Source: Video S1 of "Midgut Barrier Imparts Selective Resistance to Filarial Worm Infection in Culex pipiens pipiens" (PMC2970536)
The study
The authors let two mosquitoes, Aedes aegypti (Black eye Liverpool strain, LVP) and an Iowa strain of Culex pipiens pipiens, feed on gerbils infected with the filarial worms Brugia. They compare the microfilariae (mf, the larvae taken up with the blood) after time in the midgut of each species.

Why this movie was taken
It records the motility of Brugia mf recovered from the midgut of Ae. aegypti LVP; a companion video shows mf from Cx. p. pipiens. The caption says only Brugia; the species is probably B. pahangi, used for most experiments. Midguts were dissected within one hour of feeding and teased apart in cold Hank's balanced salt solution, and the mf were isolated by membrane filtration. Single view, colour camera on a stereomicroscope (maximum magnification 70×); no fluorescent marker or stain is mentioned. Clips were edited for run time and cropped to highlight particular worms, so cuts or changes of framing are possible. No scale bar, clock or frame interval is given; many frames are duplicates.

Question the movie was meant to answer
How do mf taken from the Ae. aegypti midgut move, and what postures does the body take?

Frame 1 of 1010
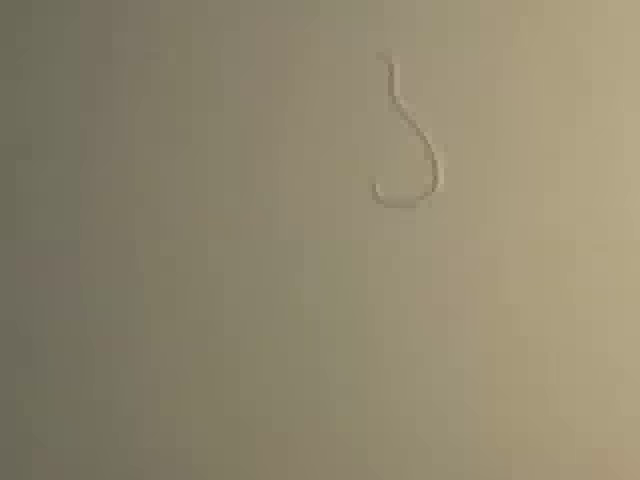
The system is a single Brugia microfilaria, a first-stage larva taken up with a gerbil's blood and recovered from an Ae. aegypti midgut within an hour of feeding. From other work, microfilariae are slender nematodes with longitudinal body-wall muscle under a flexible cuticle, and Brugia carries a loose sheath derived from the eggshell. Nematode muscle bends the body by shortening one side while the other relaxes, with pressurised internal fluid and cuticle providing the restoring stiffness. Alternating these contractions makes the larva thrash. In a competent mosquito the larva must cross the midgut wall, usually within hours, to reach the thoracic flight muscles, so vigorous movement probably matters for escape. The movie asks whether this midgut leaves the larva able to bend freely, for comparison with larvae from Culex.

At this moment the larva holds a deep hook: one end curls back through roughly a half circle, while the other half is straighter and bends gently the opposite way. Such unequal, opposed curvature fits regional muscle contraction in a supple body, although one still cannot separate active bending from a passive resting posture. Contrast comes only from refraction at the body edge, so neither the sheath nor head versus tail can be identified.

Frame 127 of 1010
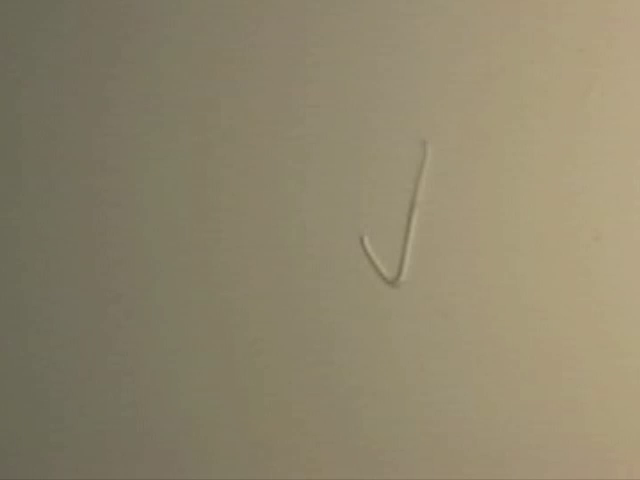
The larva is thrashing actively in a fast, repeated beat, which settles the earlier doubt: passive drift could not close one body into a hook or curl and re-open it to a long shallow S or near-straight line about every six frames, often with the next bend toward the opposite side. Along the way the body passes through compact coils and crossed loops and reaches the present sharp V. Body-wall muscle on opposite sides is probably contracting in alternation, with internal pressure and the elastic cuticle helping to re-extend the body. The bend is now concentrated about a third of the way from one end, while the longer arm is almost straight, so contraction seems to be regional.

The coil and loop look much shorter than the extended worm, probably because parts cross or tilt out of the focal plane. Despite this effort the larva shifts by only about a fifth of a body length, as expected of a worm flexing in free fluid with little to push against. This individual therefore remains supple after its time in the Aedes midgut; whether it could cross the midgut wall is not tested here.

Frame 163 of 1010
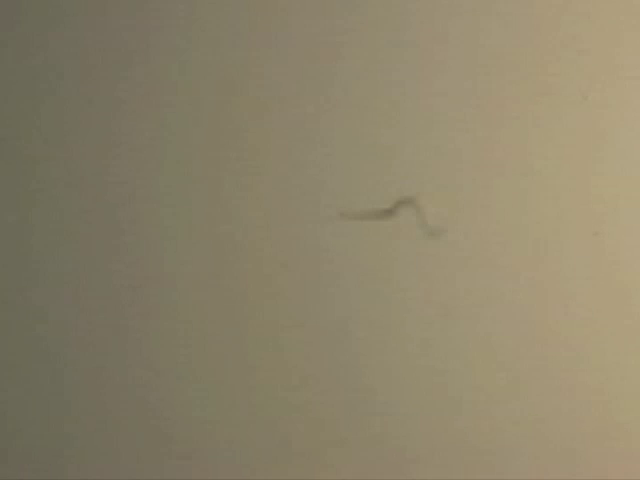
The larva keeps thrashing, and its body wall now bends at several places at once. It opens from the V into a nearly straight body with one end tightly hooked, arches half its length into a C, swings into an open J, straightens with a hooked end again, rounds into a near-closed ring of the opposite sense, and then folds into the present zigzag. In that zigzag, neighbouring regions curve in opposite directions, so opposing muscle sectors are probably contracting at different points along the body, which strengthens the case for regional control. Successive bends close about every six frames, an even beat, although its rate in seconds stays unknown and each bend is caught in only about three views.

The larva now looks short and blurred, most likely because parts tilt out of focus or move quickly, rather than because it has contracted in length. In nematodes generally, muscle bends the body mainly dorsoventrally, so the body may also be rolling or pitching in the fluid. It still makes little net progress, and no segment appears stiff or persistently straight.

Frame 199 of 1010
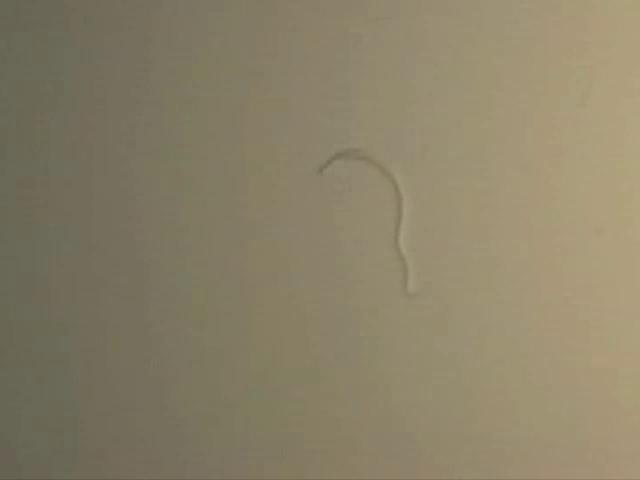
The larva swings its main bend from one side of the body to the other several times, the clearest evidence yet that opposing muscle fields take turns. From the zigzag it straightens, hooks to one side, opens into a shallow wave, curls to the other side and relaxes into an arch. The larger bend next reverses into a U, tightens into a V with its apex nearer one end, and finally curls back and opens to an arch of the original sense. The beat keeps its spacing of about six frames per bend. Rolling could also mirror a bend, so some of this reversal may be rotation.

The recovered length supports the earlier reading that the zigzag was foreshortened. While one arm makes the broad sweeps, the other end often carries smaller kinks, so curvature is probably controlled locally there too; drag from the fluid or a loose sheath could contribute. That end sometimes fades out faintly, but sheath and defocused body cannot be told apart. The larva remains supple and still gains little ground.

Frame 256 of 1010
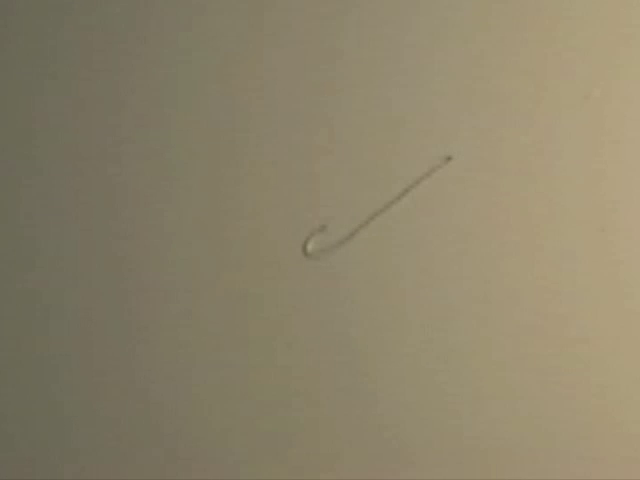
The larva repeatedly flexes between two opposed postures, which strengthens the case for a recurring beat. From the arch it folds one end into a hairpin of the opposite sense, curls back almost into a circle, reverses into a J, sweeps round again into a wide open loop, and reverses once more into the present hook, passing through straighter postures between bends. The same end leads throughout, so opposing muscle fields are probably contracting in turn.

The two phases are not mirror images: when the body curls broadly, the far end bends the opposite way, but on the reverse stroke that end lies mostly straight. Rolling alone therefore cannot explain the reversals. In the last step a broad U opens until the leading half is nearly straight before a fresh, tighter hook forms nearer the tip, so this hook is a new contraction, not the old bend moving outward. That pause in the extended posture is longer than in earlier bends. The straight arm repeatedly bends again, so it reflects a phase of the beat, not stiffness.

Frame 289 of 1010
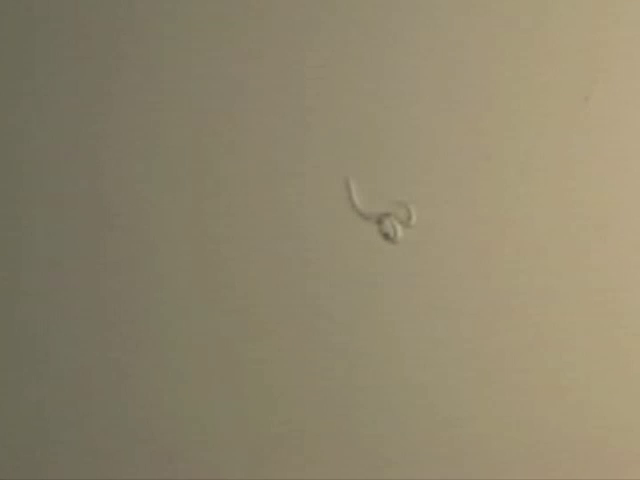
The larva stops its fast beat and coils one end into a tight loop, which it keeps through the rest of the interval while its free ends go on flexing slowly. The end that had been making the large strokes first closes on itself; the straight arm then bends at its far tip and folds over, so both ends are curved at once. The body gathers into a compact coil with one arm protruding, and finally a small loop lies between two free ends, one gently curved and the other hooked. Sustained contraction along one side probably holds the loop, while muscle nearer the ends acts separately.

The loop begins at the large-stroke end and finishes within the body: the tip of that end slips out of the coil and lengthens, while the arm on the other side shortens and hooks. The coil has therefore passed inward along the body, probably as a slow wave of contraction. The crossings imply bending or twisting out of the focal plane, and overlap explains the short outline. Once-straight regions again curl readily, so the larva remains supple.

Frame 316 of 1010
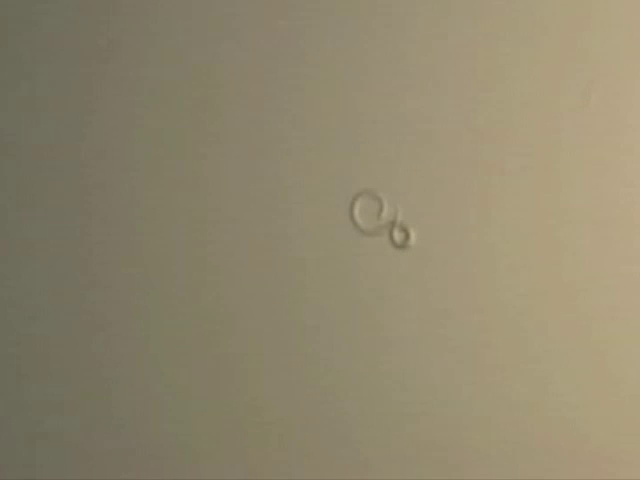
The larva holds a tight loop near one end while the long free arm goes through a reversing beat, so the two regions probably follow separate patterns of muscle contraction. The arm first curves one way, then its tip recurves into an S, and next the arm folds in the opposite sense. It then extends almost straight and finally sweeps round in the original direction into a broad ring, giving the present paired-loop posture. The reversals without uncoiling strengthen the case for regional control.

The short end opens from its hook, straightens, then wraps against the loop, leaving only a small tip showing now. The loop may have shifted toward that tip, or the end may have wound in or tilted out of focus. Sustained one-sided contraction could hold the coil, but self-crossing or a clinging sheath might also help retain it, a possibility the previous note underplayed. The long arm's quick change from straight to ring shows it remains supple; the persistent loop's own flexibility is less certain.

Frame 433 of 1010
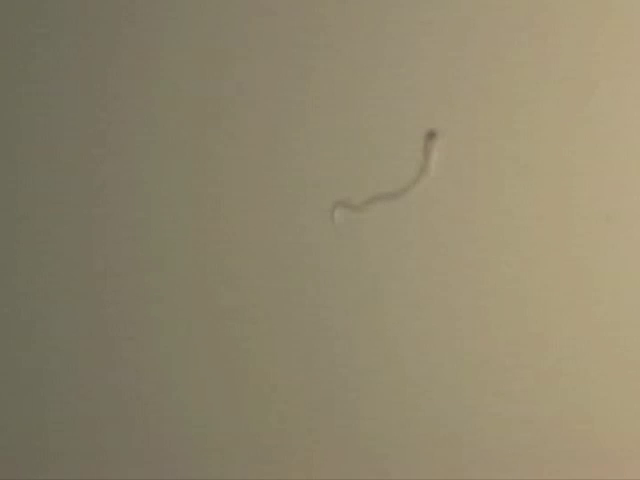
The larva undoes its persistent loop and returns to its fast side-to-side beat, so the loop was not a permanent tangle or a sheath holding the body shut, which resolves the doubt left by the last note. The broad ring first opens into a straight shaft with a curl at each end. The tight coil then unwinds at the fainter end, opposite the end where it first formed, so it has probably passed along most of the body. The larva lies almost straight for a moment, its most extended posture so far.

Bending then resumes, again about every six frames, and one end makes large strokes first to one side and then the other, through large loops with a wavy tail-piece, a sharp V, and a broad C with a small coil at the other end, close to the earlier paired-loop posture, before the present shallow S. Slow coiling and fast beating are therefore probably two modes of the same muscle system.

When both ends curl around a straight shaft, muscle at the ends is probably contracting while opposing muscle between them is relaxed or balanced. One end repeatedly looks dark and thickened, probably because it bends toward or away from the viewer, so the thrashing is three-dimensional. The larva still gains little ground.

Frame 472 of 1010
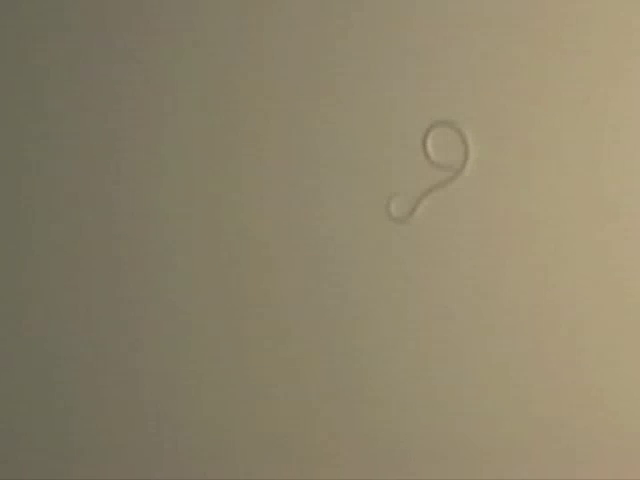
The larva continues its beat, with one end making the large strokes while the rest of the body recoils. That end hooks back, arches the opposite way, closes into a loop, straightens and bends again to the same apparent side as a ring, reverses into an arch, and finally recoils into the present closed loop. A new bend closes about every six frames and the body extends between them. Two full reversals strengthen the case for muscle fields on opposite sides taking turns; the repeat on one side may mean the body rolled between bends.

The middle of the body swings steeper when the large end sweeps one way and flattens when it sweeps back. This fits a free body in viscous fluid, where bending one arm turns the rest the opposite way, and probably explains why so much effort gains little ground.

The other end alternates between small kinks and straight stretches, and now hooks toward the same side as the loop, with the shaft between bent slightly the other way. The dark, thick tip belongs to the large-stroke end and appears just before and after that end shows as a loop, which supports a curl seen edge-on. The larva remains supple.

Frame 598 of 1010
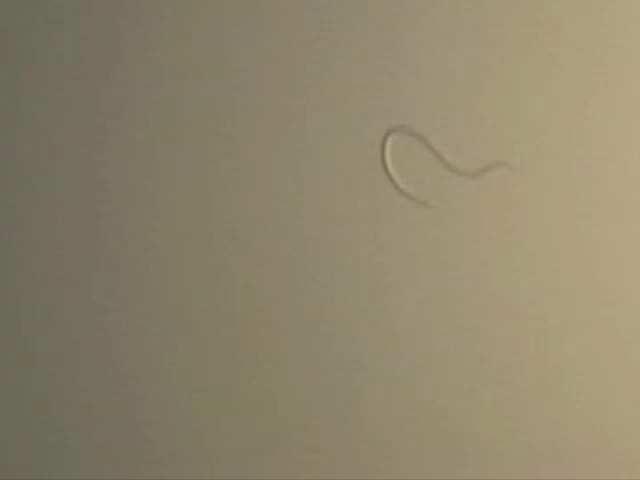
The larva goes on switching its main bend from one side of the body to the other, in the same beat as before. From the closed loop it extends and hooks the opposite way, and then passes repeatedly between hooks or V-shaped folds of one sense and loops or rings of the other, straightening between many of them, until it reaches the present hairpin. A bend closes about every six frames, so the interval holds well over a dozen. Opposing muscle fields are probably taking turns.

Some bends appear as narrow folds with dark points at the apex and tips, probably curves seen edge-on. Similar views tend to return about every 20 frames, roughly every third bend, so the larva probably also rolls as it beats; the side seen cannot be assigned to one muscle field for every bend.

The other end hooks, straightens, then carries several short, opposed kinks that differ from view to view. This fits a finer local muscle pattern, possibly a small travelling wave, beside the broad bend. Its tip fades, which could be tapering, defocus or trailing sheath. The kinked arm swings round as the large arm bends, probably through recoil. The larva remains supple, with little net travel.

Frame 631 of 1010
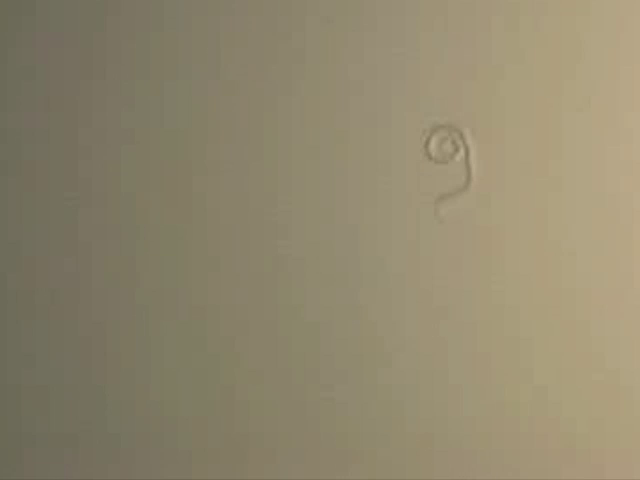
The larva makes a few last side-to-side bends and then winds its large-stroke end into a tight spiral. Its hairpin first collapses to a zigzag fold with dark points, but the whole body then straightens before hooking into a J of the opposite sense. It straightens again apart from a small dark curl at the tip, narrows to a V and reopens as a horseshoe of the original sense. Because the body extends between these postures, the reversals probably reflect new contractions of opposing muscle; the dark, narrow folds suggest that the body also rolls or tilts, so that some bends are seen edge-on.

The horseshoe then takes in more of the body and, without re-opening to a straight line, tightens to more than one turn. The fast beat has given way to a stronger, sustained contraction along one side, probably spreading from that end. Meanwhile the other end is zigzagged, straight in the J, then kinked again, so its bends are transient and locally controlled. This larva remains supple along its length, with little net travel.

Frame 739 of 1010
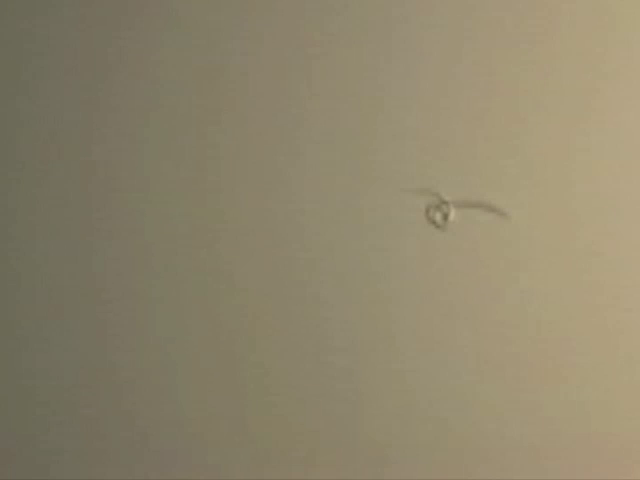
The larva winds itself into a compact coil, frees both ends while a loop remains within the body, and then starts a second coil, much like its earlier coiling episode, so this sequence is probably part of its repertoire. The spiral at the large-stroke end tightens and takes in the outer arm until the body gathers into a dark clump, probably through strong contraction along one side plus overlap and tilt. A crisp end then emerges and lengthens on one side while a shorter, fainter end is left on the other, with the loop now nearer the fainter end. The long arm curls at its own tip to make paired loops; the older loop opens as a hooked tail, and a crisp arm slips out of the newer coil, leaving a central loop between two arms.

The coil probably passes along the body from the large-stroke end toward the fainter one and unwinds there, twice over, although the clump briefly hides the ends. Crossing itself requires the body to bend or twist out of plane. All this is far slower than the beat. The free ends keep flexing and re-extending, so they remain supple. The larva has shifted modestly, perhaps by drift or sinking as much as by propulsion.

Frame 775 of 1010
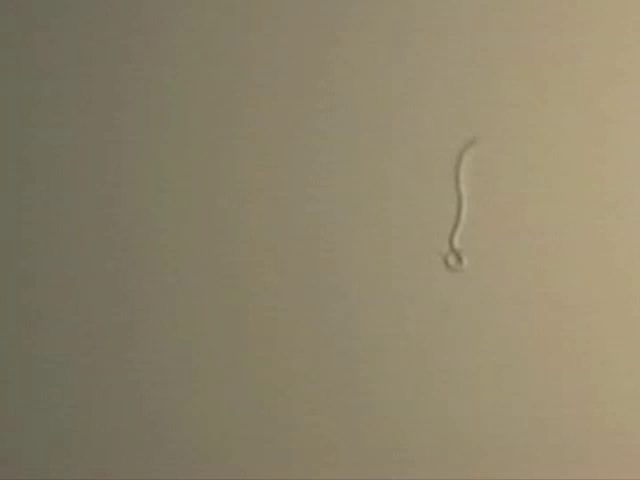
The larva lets its central loop run to one end while the rest of its body uncurls and begins to beat again, repeating the division of labour seen in its earlier coiling episode. Both arms first swing to the same side of the loop, the crisp arm lengthening as the faint one shortens, and the body then gathers into a dark zigzag with one straight arm. It emerges with the coil at the fainter end and a sharply hooked far tip; the dark apex of that hook suggests a bend partly toward or away from the viewer.

The long arm next arches into a C, recurves into an S, hooks the opposite way and extends into a shallow wave. Muscle along it is probably contracting in alternation, while sustained one-sided contraction holds the coil. The coil looks narrow and then rounder, so it is probably also turning in the fluid.

The coil has again moved away from the large-stroke end, the same direction as before, although the zigzag briefly hides continuity. This fits a slow wave of contraction passing along the body. The long arm remains supple; the coil has not yet reopened.

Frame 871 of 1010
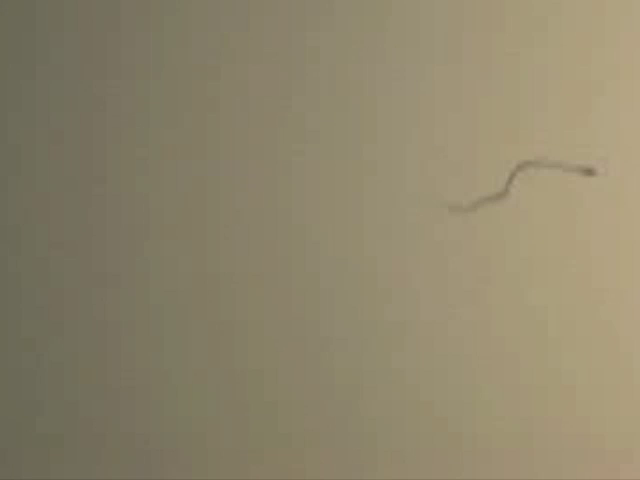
The larva resumes its full side-to-side beat and unwinds its persistent end coil. The long arm hooks one way, then the other, about once every six frames, at first with the coil still held at the far end. The coil then loosens to a small dark-tipped hook as the body stretches into a long S, and soon the formerly coiled end lies straight and tapered while the long arm closes into a full ring. This answers the last note's open question: the coil was reversible, so it was probably held by sustained muscle contraction rather than by a fixed tangle.

The bends go on reversing, through hooks, rings and an S-like wave with straighter postures between, to the present nearly straight arm with a dark tip. Opposing muscle fields are probably taking turns, while the dark tips and narrow folds suggest that some bends are seen edge-on as the body rolls. Opposed kinks now occupy the other half, so regional control continues, and the once-coiled end is supple too. The larva has shifted by about a third of a body length in this interval, more than while it was coiled.

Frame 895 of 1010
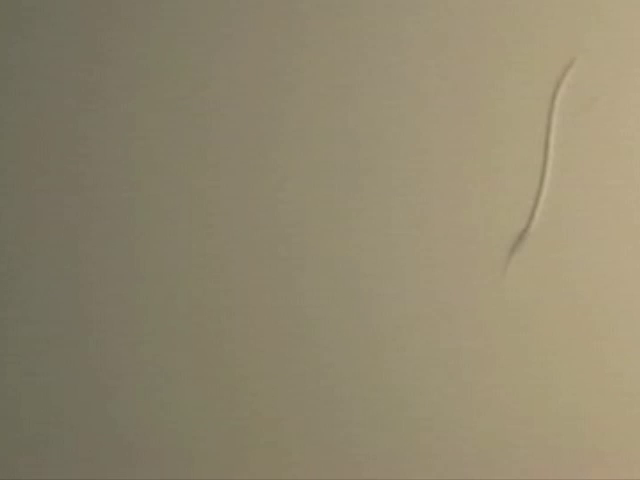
The larva keeps switching its main bend from side to side. The end with the dark tip hooks and arches one way, then swings back as the body lengthens into a shallow S. That last bend deepens into a near-ring with the tip tucked inside, as if contraction along one side had spread over more of the body. Opposing muscle fields are probably taking turns, though rolling could mirror some bends.

The ring next opens out and then gives way to a short fold with dark points at its bends, probably curves seen edge-on as the larva turns. It then opens almost straight, its axis swung well round, so the shortness was foreshortening and folding rather than contraction in length. Such straight postures keep recurring between bends, so this is probably the crossing from one contraction to the next, with internal pressure and cuticle aiding re-extension, rather than a lasting relaxation.

The kinks in the other half also smooth out, so neither half is stiff. One end fades to a thin point, which could be a tapered tail, defocus or trailing sheath.

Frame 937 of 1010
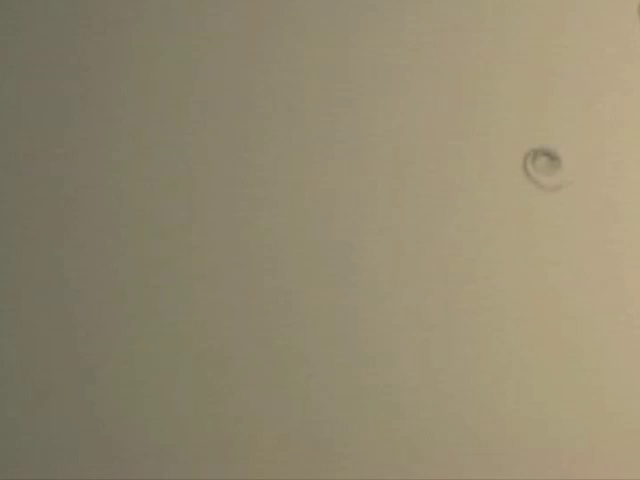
The larva makes a few more side-to-side bends, then stops beating and winds almost its whole body into one compact coil, and this time the winding can be followed. From its nearly straight posture it bends sharply, with one arm straight and the other kinked, then hooks in the opposite sense, which means either opposing muscle took over or the body rolled. After straightening, the same end curls in the original sense and closes into a loop, which becomes a spiral of more than one turn. That spiral takes up progressively more of the shaft, until only a short curved tip trails outside.

Contraction along one side probably begins at the large-stroke end and spreads along the body, as at the start of its earlier coils. About two overlapping turns could hold the body's length, so the larva need not have shortened.

The other half still carries small opposed kinks and a hooked tip until it is wound in, so both halves were flexible on entering the coil. Whether this coil reopens, as earlier ones did, is not yet shown.

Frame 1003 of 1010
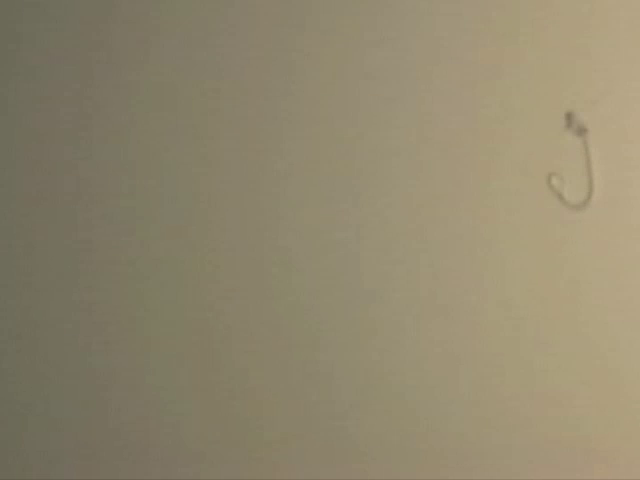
The larva unwinds its whole-body coil, which answers the last note's open question: like earlier coils, it was reversible. The coil first tightens or turns edge-on into a dark clump, then two free ends emerge, and the body springs out into a long, angled shaft with a small loop at one end. Muscle holding the coil has probably relaxed, helped by opposing muscle, internal pressure and the elastic cuticle.

The angled middle then straightens while the terminal loop persists through a change of side, so the larva probably rolled or tightened that end anew. Finally the loop opens to a hook and the shaft beside it bends into a broad J, perhaps because contraction spreads inward again. The other end changes from a shallow wave to a compact, dark zigzag, probably sharp bends seen partly end-on.

Both halves have thus coiled and straightened repeatedly, so this larva remains supple after its time in the Aedes midgut, though one worm cannot represent all larvae.

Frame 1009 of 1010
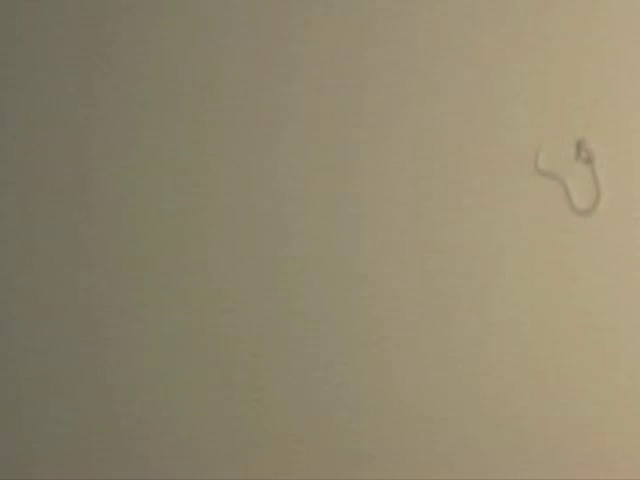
The larva sends a bend a short way along its body and follows it with one of opposite sense, a small sign of a travelling wave. The terminal hook opens, the arm beside it straightens, and a reverse curve forms between the still-curved tip and the broad bend. The J becomes an S-like wave whose U-shaped bend is narrower, slightly farther from the open tip and nearer the compact end. Opposing muscle is probably contracting behind a bend that moves inward from that tip, although tilt could contribute to the apparent shift. Contraction was therefore not simply spreading into a larger curl.

Meanwhile the other end stays tightly folded, now looking more like a small, partly edge-on loop, and moves toward the bend, probably by recoil. The movie ends before it reopens, but similar folds opened earlier. This larva therefore remains active and supple throughout the clip, alternating a fast beat with slow coiling, and by the end it lies about three-quarters of a body length from where it began.

